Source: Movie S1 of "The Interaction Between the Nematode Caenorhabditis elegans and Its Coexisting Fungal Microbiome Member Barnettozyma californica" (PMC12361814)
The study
The authors isolate a yeast, B. californica strain MYf642, from a laboratory compost mesocosm containing C. elegans. They sequence its genome and test how the worm and the yeast interact, using the yeast alone, the standard food bacterium E. coli OP50, or a mixture, with assays of colonisation, population growth, development and behaviour.

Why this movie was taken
It is part of the basic description of how worms behave with this yeast, alongside separate images of stained yeast. It is a single-panel, close-up view of part of a living worm on a surface with B. californica MYf642. The view looks like transmitted light with an orange-brown tint; no fluorescent marker or stain is mentioned for the movie. The worm strain, worm stage, microscope, frame interval and scale are not stated, and no clock or scale bar is visible in the frames supplied. The caption names only the yeast; whether bacteria are also present is not stated. About half of the 839 frames are duplicates.

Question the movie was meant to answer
How does the worm behave among the yeast, and what, if anything, happens to the yeast cells?

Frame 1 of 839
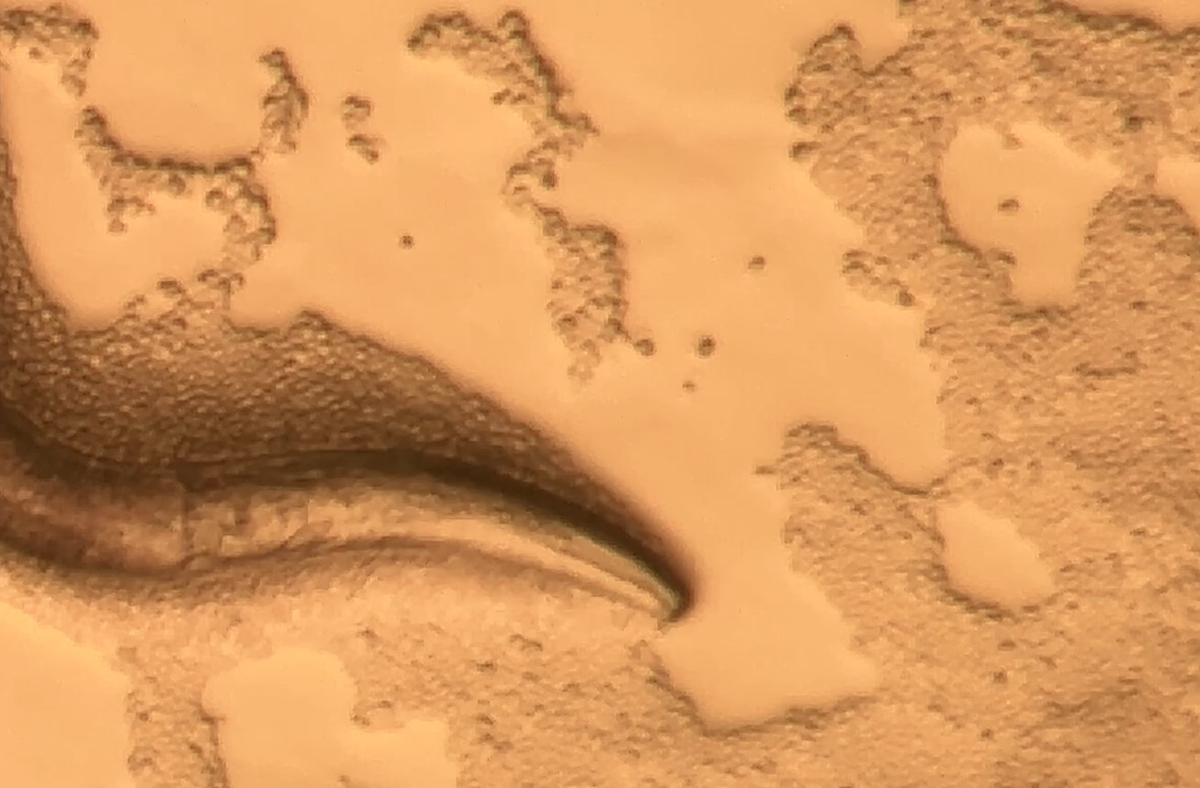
This is a meeting between a grazing nematode and a yeast that could be its food, its passenger or simply its surroundings. *C. elegans* is known to feed by rhythmic pharyngeal pumping: the muscular pharynx draws in suspended microbes, expels the liquid, and passes the particles to a hard cuticular grinder in its terminal bulb, which crushes them before they reach the intestine (PMC9462848). Yeast cells are much larger than *E. coli*, so whether they get through the mouth, and whether they break in the grinder, are real questions here. The worm crawls by passing body bends along its length, while surface tension in a thin water film presses it to the substrate.

At the start, *B. californica* covers the surface as a patchy, mostly single-layer lawn of rounded cells, with bare gaps, small clusters and a few lone cells. The worm lies curved within it, and yeast is packed densely along one flank, probably gathered in the dark liquid meniscus that clings to the cuticle. Its tapered end, in a yeast-free gap, is the head: a pale pharynx runs back from it to a terminal bulb containing the small dark grinder, and a sharp boundary just behind marks the start of the darker intestine. One frame cannot show pumping, swallowing or crawling, and no yeast cell can be identified inside the gut.

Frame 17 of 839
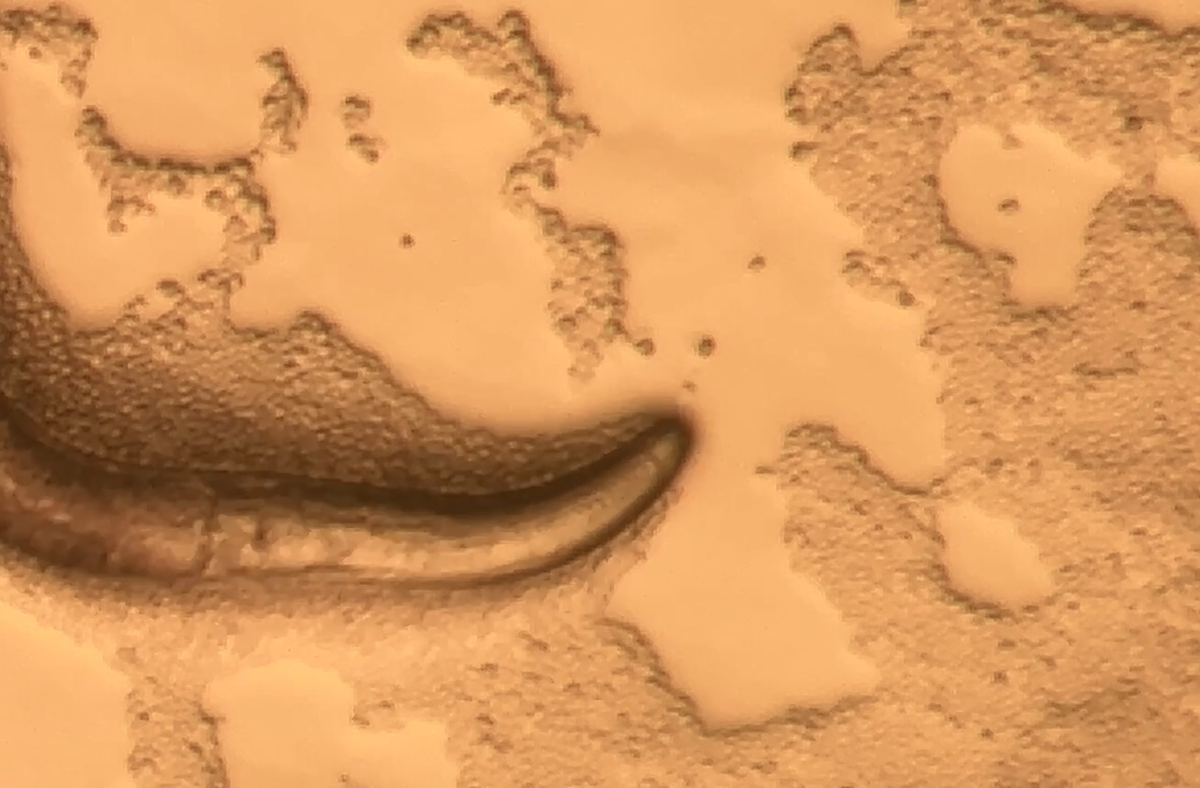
The worm swings its head across to the other side, most likely a dorsoventral exploratory bend, while its pharynx is already pumping. In *C. elegans*, cholinergic motor neurons drive such bends by contracting body-wall muscle on one side, while GABA-mediated inhibition relaxes the other. The tip sweeps toward the yeast-rich flank quickly at first, curls most tightly, then eases into a broader arc extending further back. The boundary between pharynx and intestine shifts only about a fifth of a body width toward the tip, so this is mostly reorientation with little forward crawling. In the terminal bulb the dark grinder twists out of its upright position and springs back more than once, which is how contraction of the pharyngeal muscle moves it (PMC7239488).

The yeast beside the cuticle is displaced with the worm. The packed cells on the inner side of the bend are confined to a newly curved pocket, and a thin fringe follows the outer flank as the bare gap opens behind it. Capillary forces in the liquid film probably carry these cells, since more distant clusters and lone cells stay put. The pump is running with the mouth clear of the lawn, so it shows feeding effort rather than intake; no cell is seen being swallowed.

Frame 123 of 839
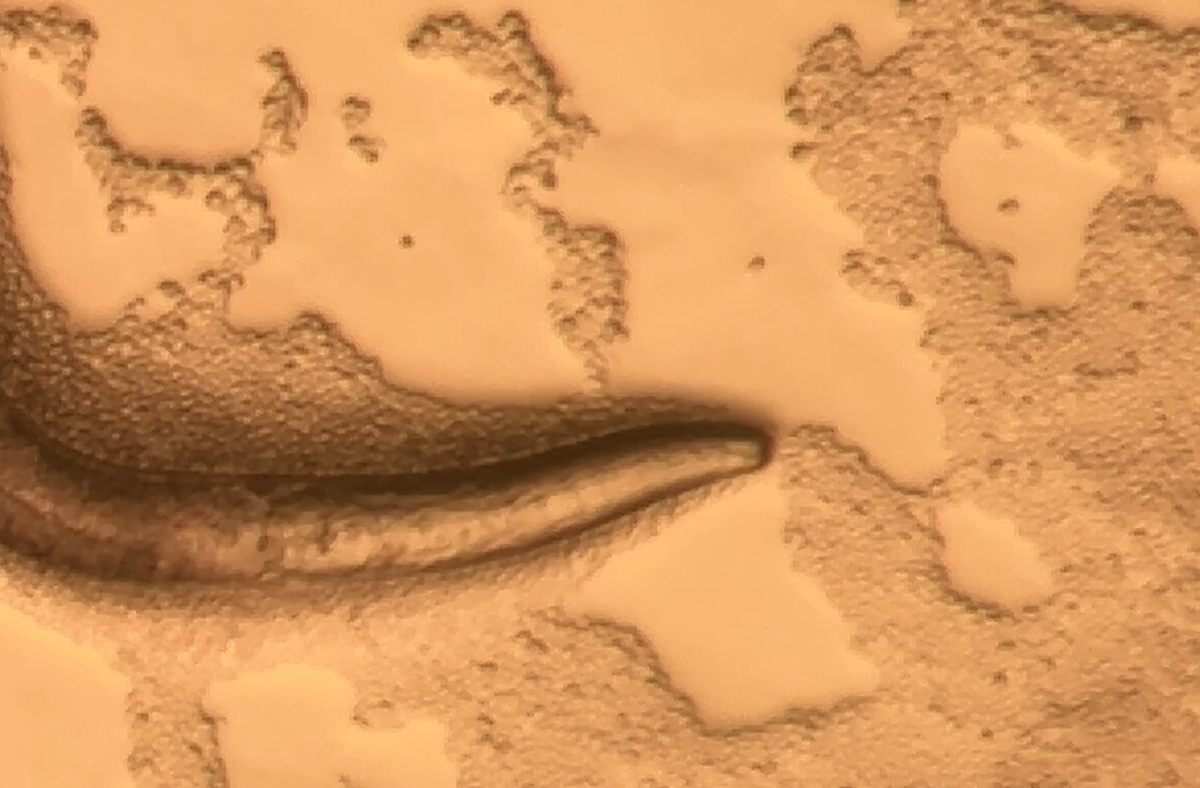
The worm now creeps forward while its head end repeatedly bends and straightens, a pattern that fits exploratory foraging within slow crawling. The tip curls toward the yeast-rich flank three more times, about once every 30 movie frames, extending between bends until it reaches the edge of the next yeast patch. The pharynx–intestine boundary advances by roughly half a body width, so this is true progress, unlike the earlier reorientation. Throughout, the grinder rotates and recoils about once every six frames, roughly five pumps for each head stroke, so the pharynx keeps its own rhythm while head and body muscles steer.

The worm also clears yeast from its path. A small lone particle, a cell at the edge of a cluster, a larger lone cell and a small spur on the patch ahead are lost one after another as the head sweeps close, while cells beyond its reach stay put. The larger lone cell touches the dark rim of liquid around the head just before vanishing. Capillary capture into that film is the likeliest explanation for most of them; with the pump running ingestion is possible, but no cell is seen entering the mouth.

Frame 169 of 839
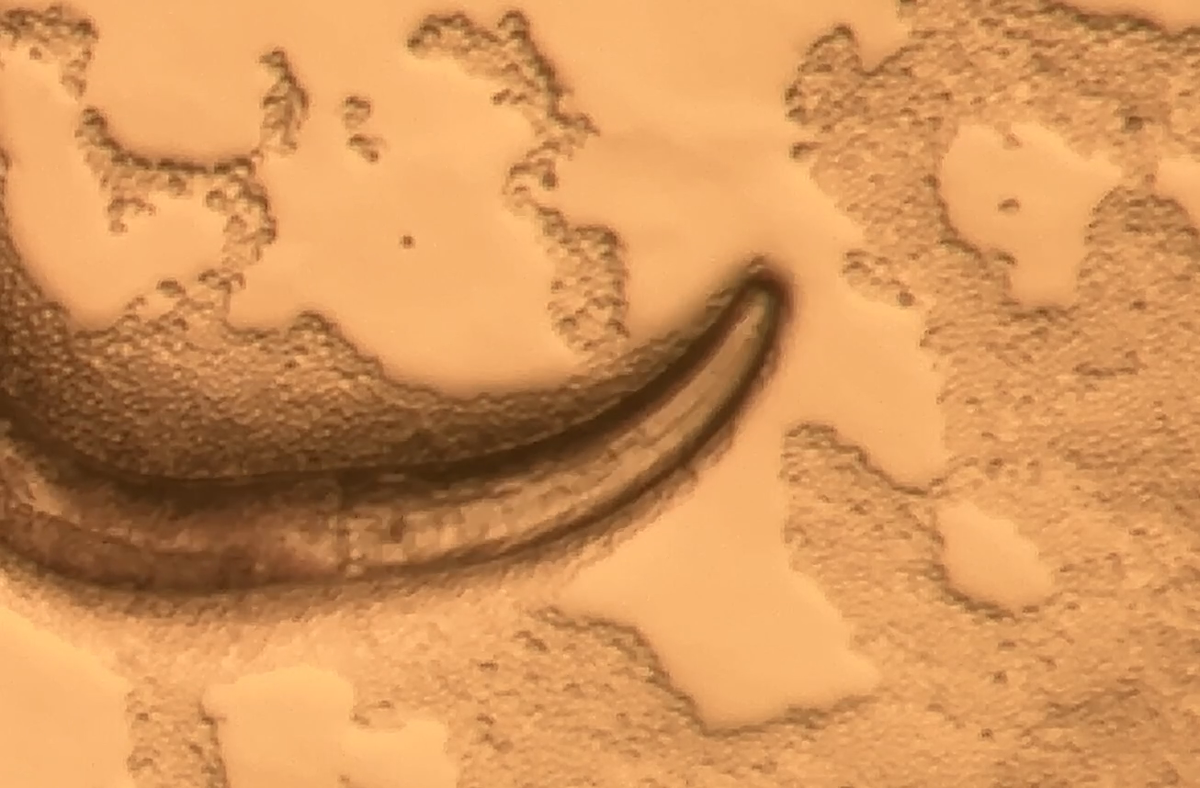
The worm turns an exploratory head bend into forward crawling. The head first straightens and dips slightly, touching the edge of the yeast patch ahead, then swings away and curls tightly toward the yeast-rich flank. The pharynx–intestine boundary barely moves until that curl, then advances by about four-fifths of a body width as the head unbends and reaches into the gap. The bend therefore seems to set a new heading, which the body then follows, probably through body-wall muscle contraction passing backward along it. The grinder keeps turning over at about one cycle per six frames, so faster crawling does not interrupt pumping.

The yeast still fares according to contact. The patch the head touched keeps its edge, but the thin tail of cells at the end of the neighbouring strip is lost after the curl brings the packed, film-bound yeast against it. Those cells were probably drawn into the film. The head now meets a lone cell, which still appears as a small bump against its dark rim, neither visibly swallowed nor clearly displaced.

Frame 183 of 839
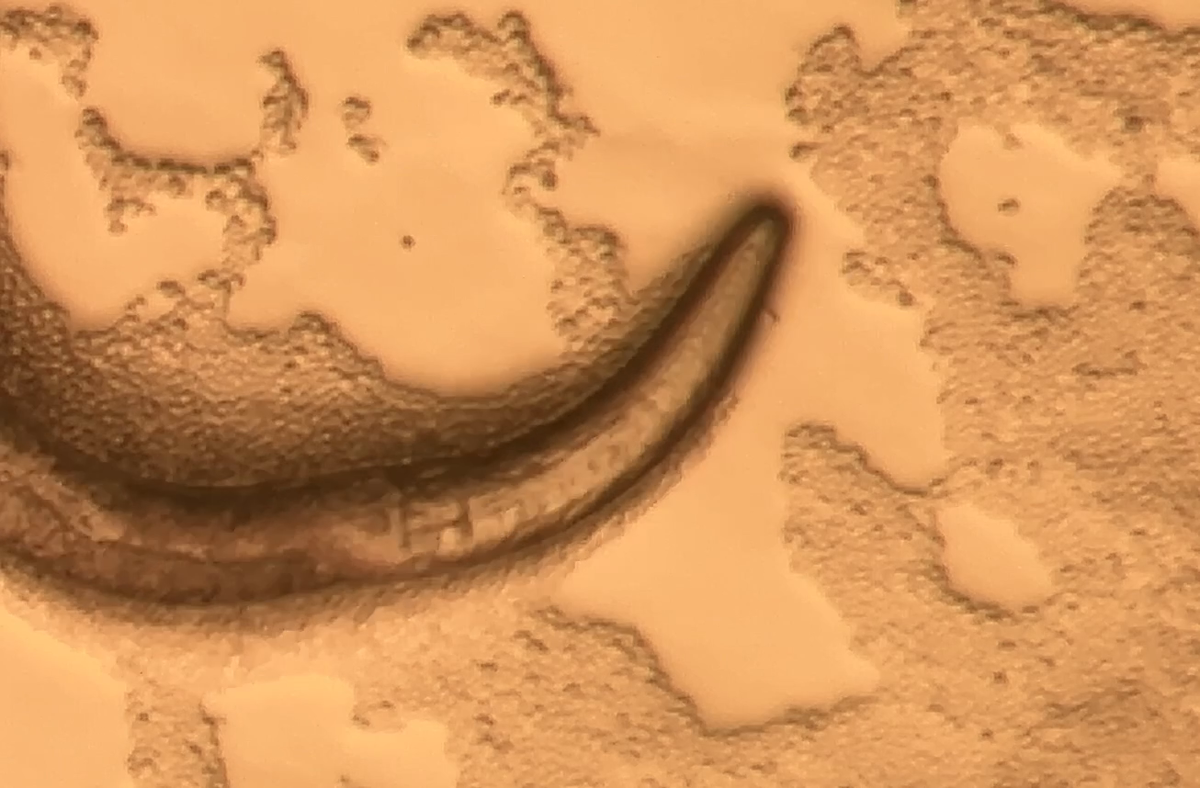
The worm now crawls forward and searches with its head at the same time. The head curls once more toward the yeast-rich flank, then unbends onto a steeper heading along that flank. The pharynx–intestine boundary advances throughout, by about half a body width, so forward propulsion here does not wait for the head bend to finish. The head muscles are probably making exploratory bends while the body wall behind them keeps up the crawling wave. Within the advancing terminal bulb the grinder twists and resets about twice, so the pharynx goes on pumping at its own steady rhythm.

The lone cell the head had met was not swallowed at that contact: at the tightest curl it is exposed just outside the head. After the head swings back, a similar bump sits on the outer flank behind the tip, probably the same cell pushed aside. A running pump therefore does not capture every cell the head touches. On the inner flank, the bend brings the packed, film-bound yeast against the lower end of the neighbouring strip, and the two merge. Cells away from the film stay put.

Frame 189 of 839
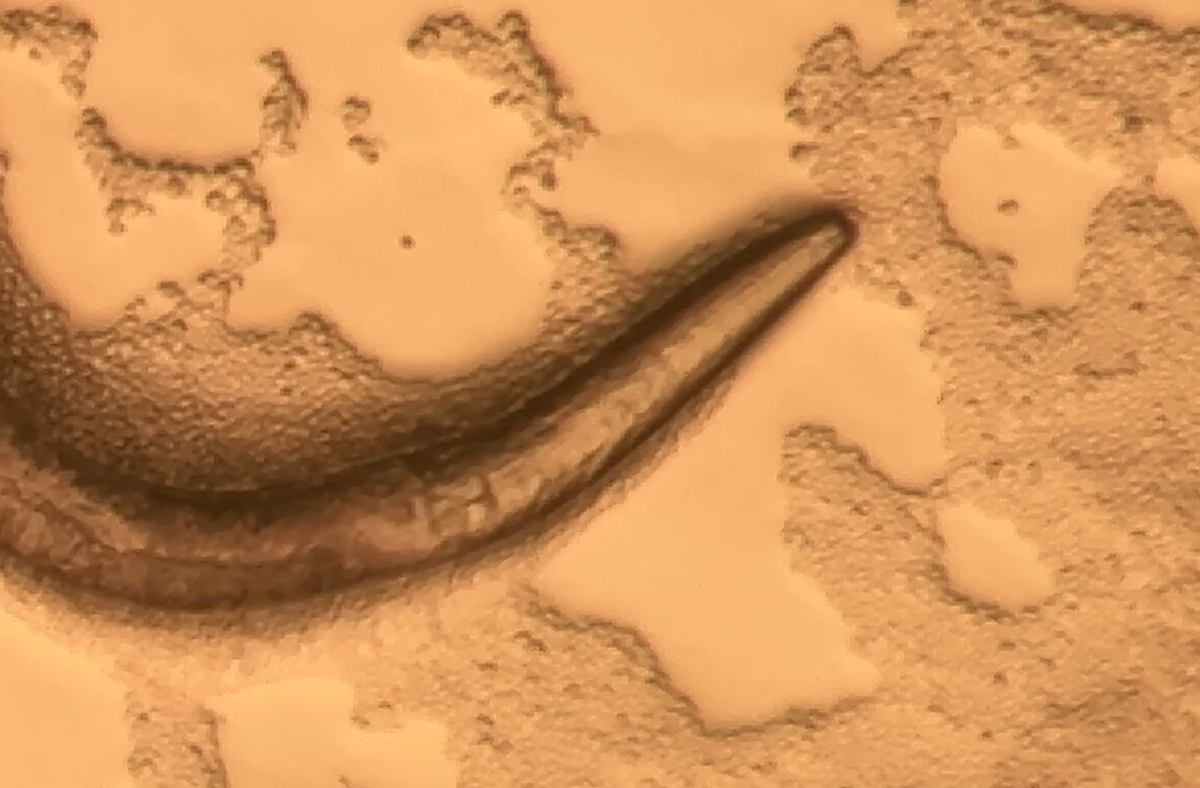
The worm swings its head outward, away from the yeast-rich flank, while its body drives forward at its fastest pace yet, and the mouth end reaches the lawn ahead. Most of the swing comes early and then slows, yet the pharynx–intestine boundary advances by about a third of a body width in only six frames. The muscles on the inner side of the bend are probably relaxing as the opposite side contracts, with the crawling wave carrying the neck along behind. The grinder turns over about once in this short span.

Contact rearranges the yeast on both sides. As the head straightens, its inner flank bulges toward the neighbouring strip, and the packed, film-bound cells take in more of its lower end. At the tip, the bare channel beside the lawn fills with cells, and the small projecting cluster loses its separate outline. The head's liquid film probably bridged to the lawn and drew loose cells toward it; direct pushing could add to this. The suspected lone cell slips back along the outer flank, then is lost against the rim, well behind the mouth, which favours capture in the film over swallowing. A pumping mouth now touches the lawn, but no ingestion is visible.

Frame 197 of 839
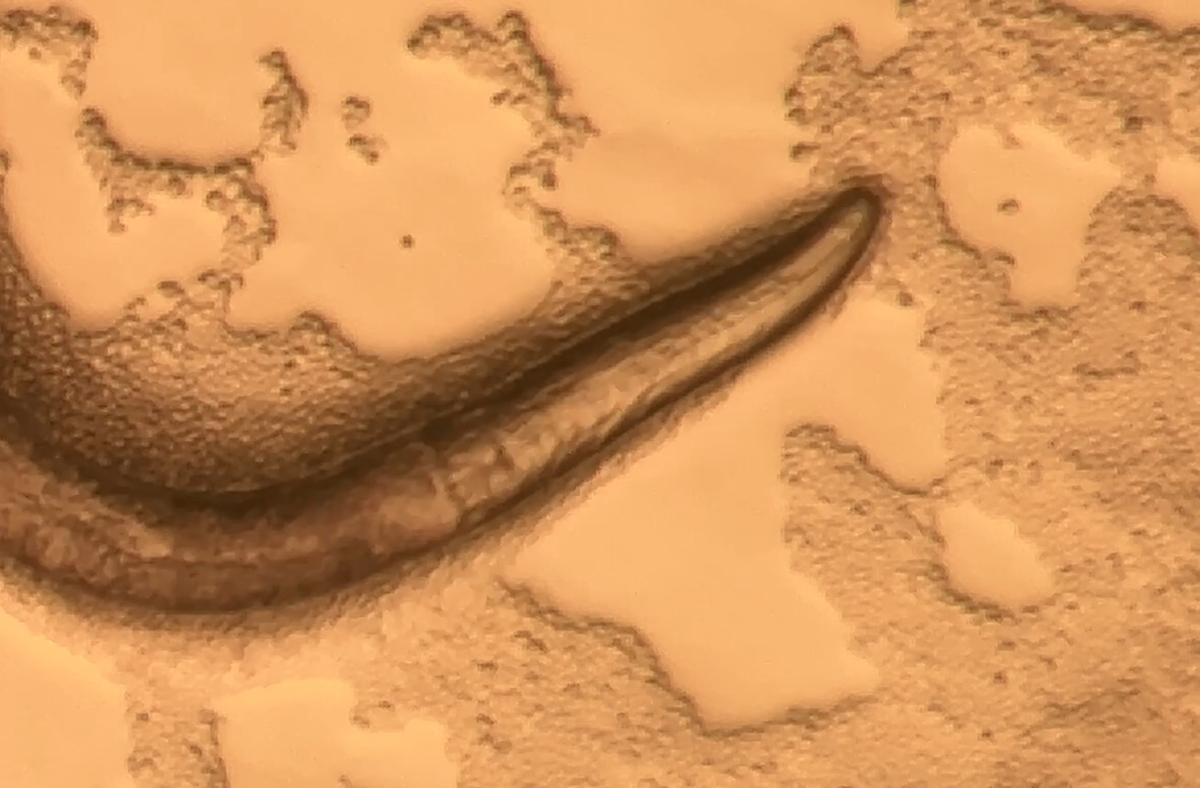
The worm pushes its mouth end into the lawn itself, combining a further head swing with a strong forward advance. The tip moves fastest at first, then slows and begins to curl back toward the yeast-rich flank, while the pharynx–intestine boundary keeps moving steadily and covers about two-fifths of a body width, at least as far as the tip. The body is therefore catching up with a head that has already started its next search stroke: head and neck muscles are probably bending anew while the body-wall wave supplies the push. The grinder twists and resets about once more, so the mouth enters dense yeast with the pump running.

Along the inner flank, the straightened body carries the packed, film-bound yeast farther into the neighbouring strip, joining the two more broadly. Behind the outer flank the bare gap widens slightly, while a thin fringe of cells stays with the cuticle. In the lawn, the bare hole just ahead of the head and the far clusters keep their outlines, so rearrangement remains local to the liquid film. No cell is seen passing the mouth.

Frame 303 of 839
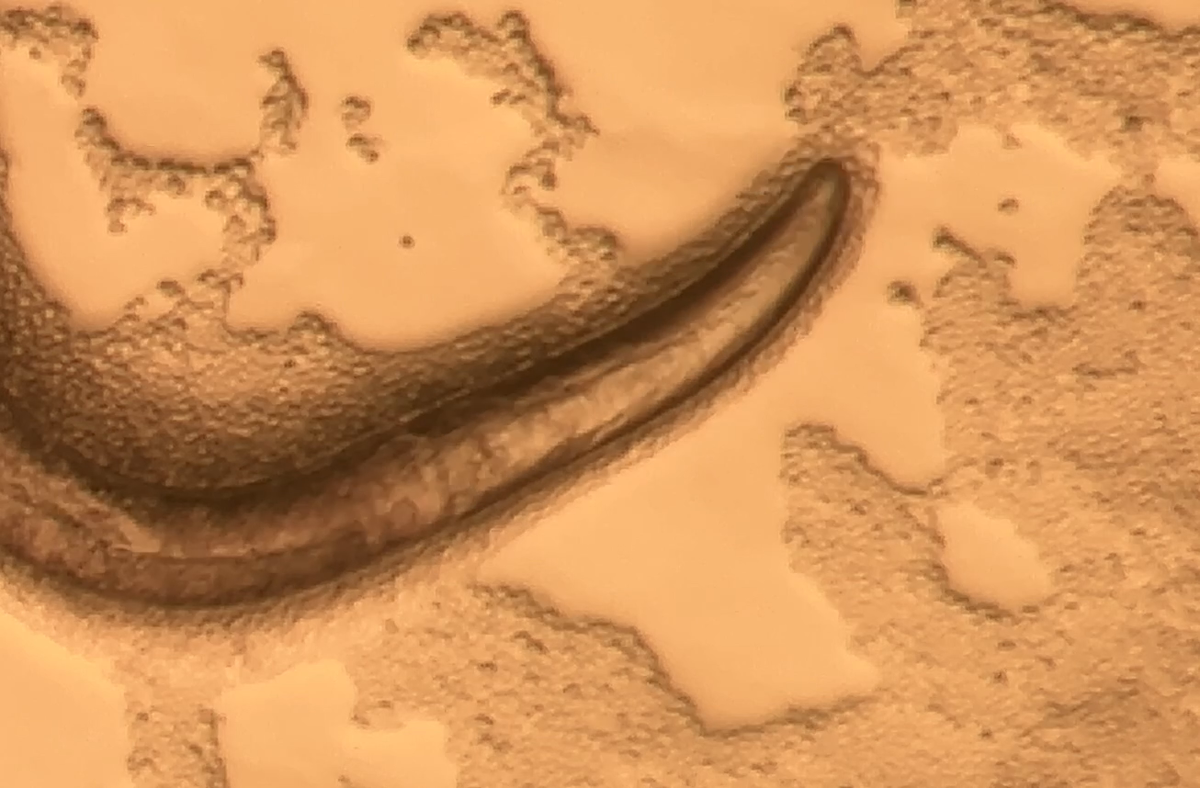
The worm ends its forward probe and begins to back out of the lawn, still swinging its head and pumping as it goes. It first drives the mouth end through the yeast bridge to the bare hole beyond, dipping away from the yeast-rich flank, while the boundary behind the pharynx moves forward by nearly half a body width. As the head then sweeps back toward that flank, the bridge gives way. Three more flank-ward curls follow at about 25-frame spacing, while the boundary stalls and then slips back to slightly behind its starting point. That is a slow reversal as well as bending; in *C. elegans*, a reversal involves body-wall waves running tail to head.

The bridge is lost during the forward push, before the worm starts to back away, so hole and channel join into one bare passage with only a small clump and a ragged projection left beside it. A thicker sleeve of cells then surrounds the tip and outer flank, so the liquid film probably stripped much of the bridge and carried it along. The grinder turned over throughout, at about one cycle per six frames, so some cells may have been eaten, but no swallowing or breakage is visible. The distant clusters hold still.

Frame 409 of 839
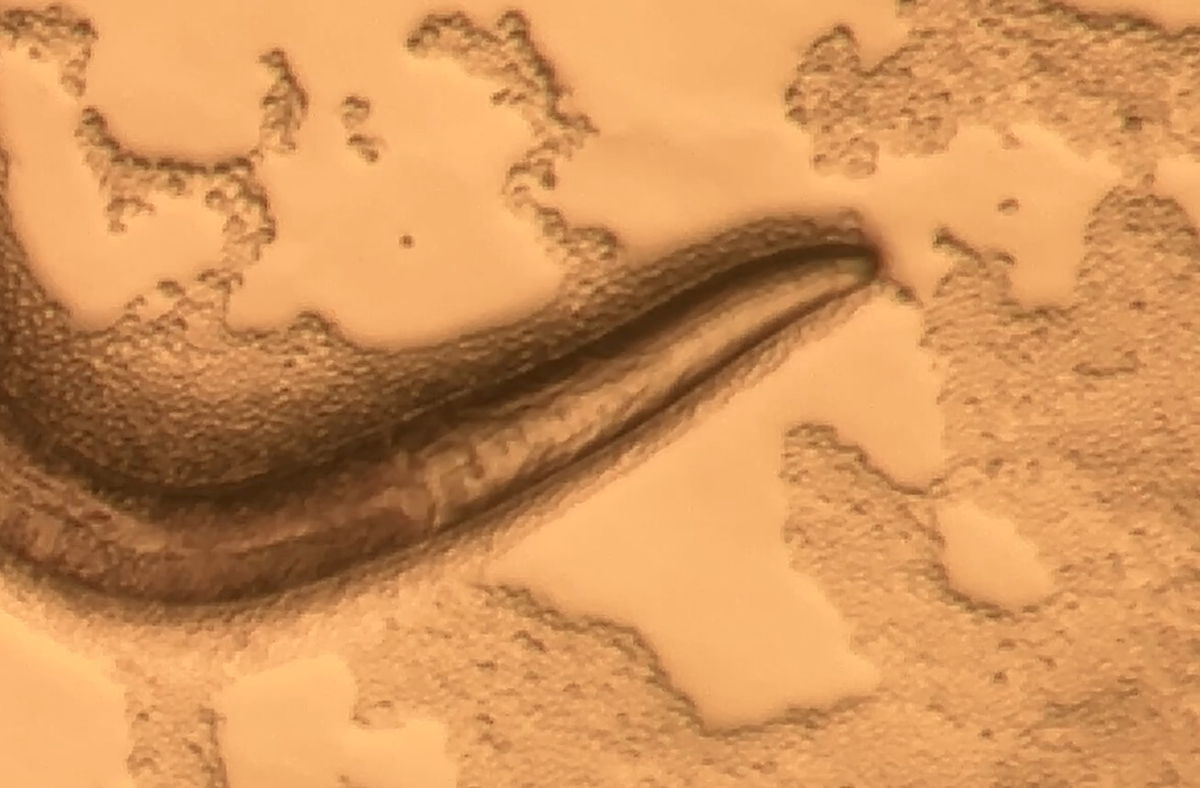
The worm first backs up in earnest, then stops and samples from the new position. The pharynx–intestine boundary retreats by about half a body width early in this interval, then holds and creeps forward only slightly. Meanwhile the head makes about four full strokes between the yeast-rich flank and the outer side, roughly one every 25 frames, until the mouth end reaches the small clump left beside the cleared passage. Most of the later reach is therefore head and neck bending, probably by alternating muscle contraction. The pharynx pumps steadily: about every six frames the front of its lumen opens as a pale, dark-edged channel while the grinder turns behind. Rounded dark specks show behind the open channel, which could be yeast drawn in or normal lumen structure.

Withdrawal breaks the sleeve's contact with the lawn ahead, leaving a few cells hanging from the lawn's edge across a clear gap. The head also emerges through its own yeast sleeve. Two bright cells at the tip slide back along the flank as the head strokes, so rearward slipping in the film explains part of the clearing; the open, pumping mouth may have taken others. By the end the mouth end is nearly bare, and the clump loses its separate outline against it.

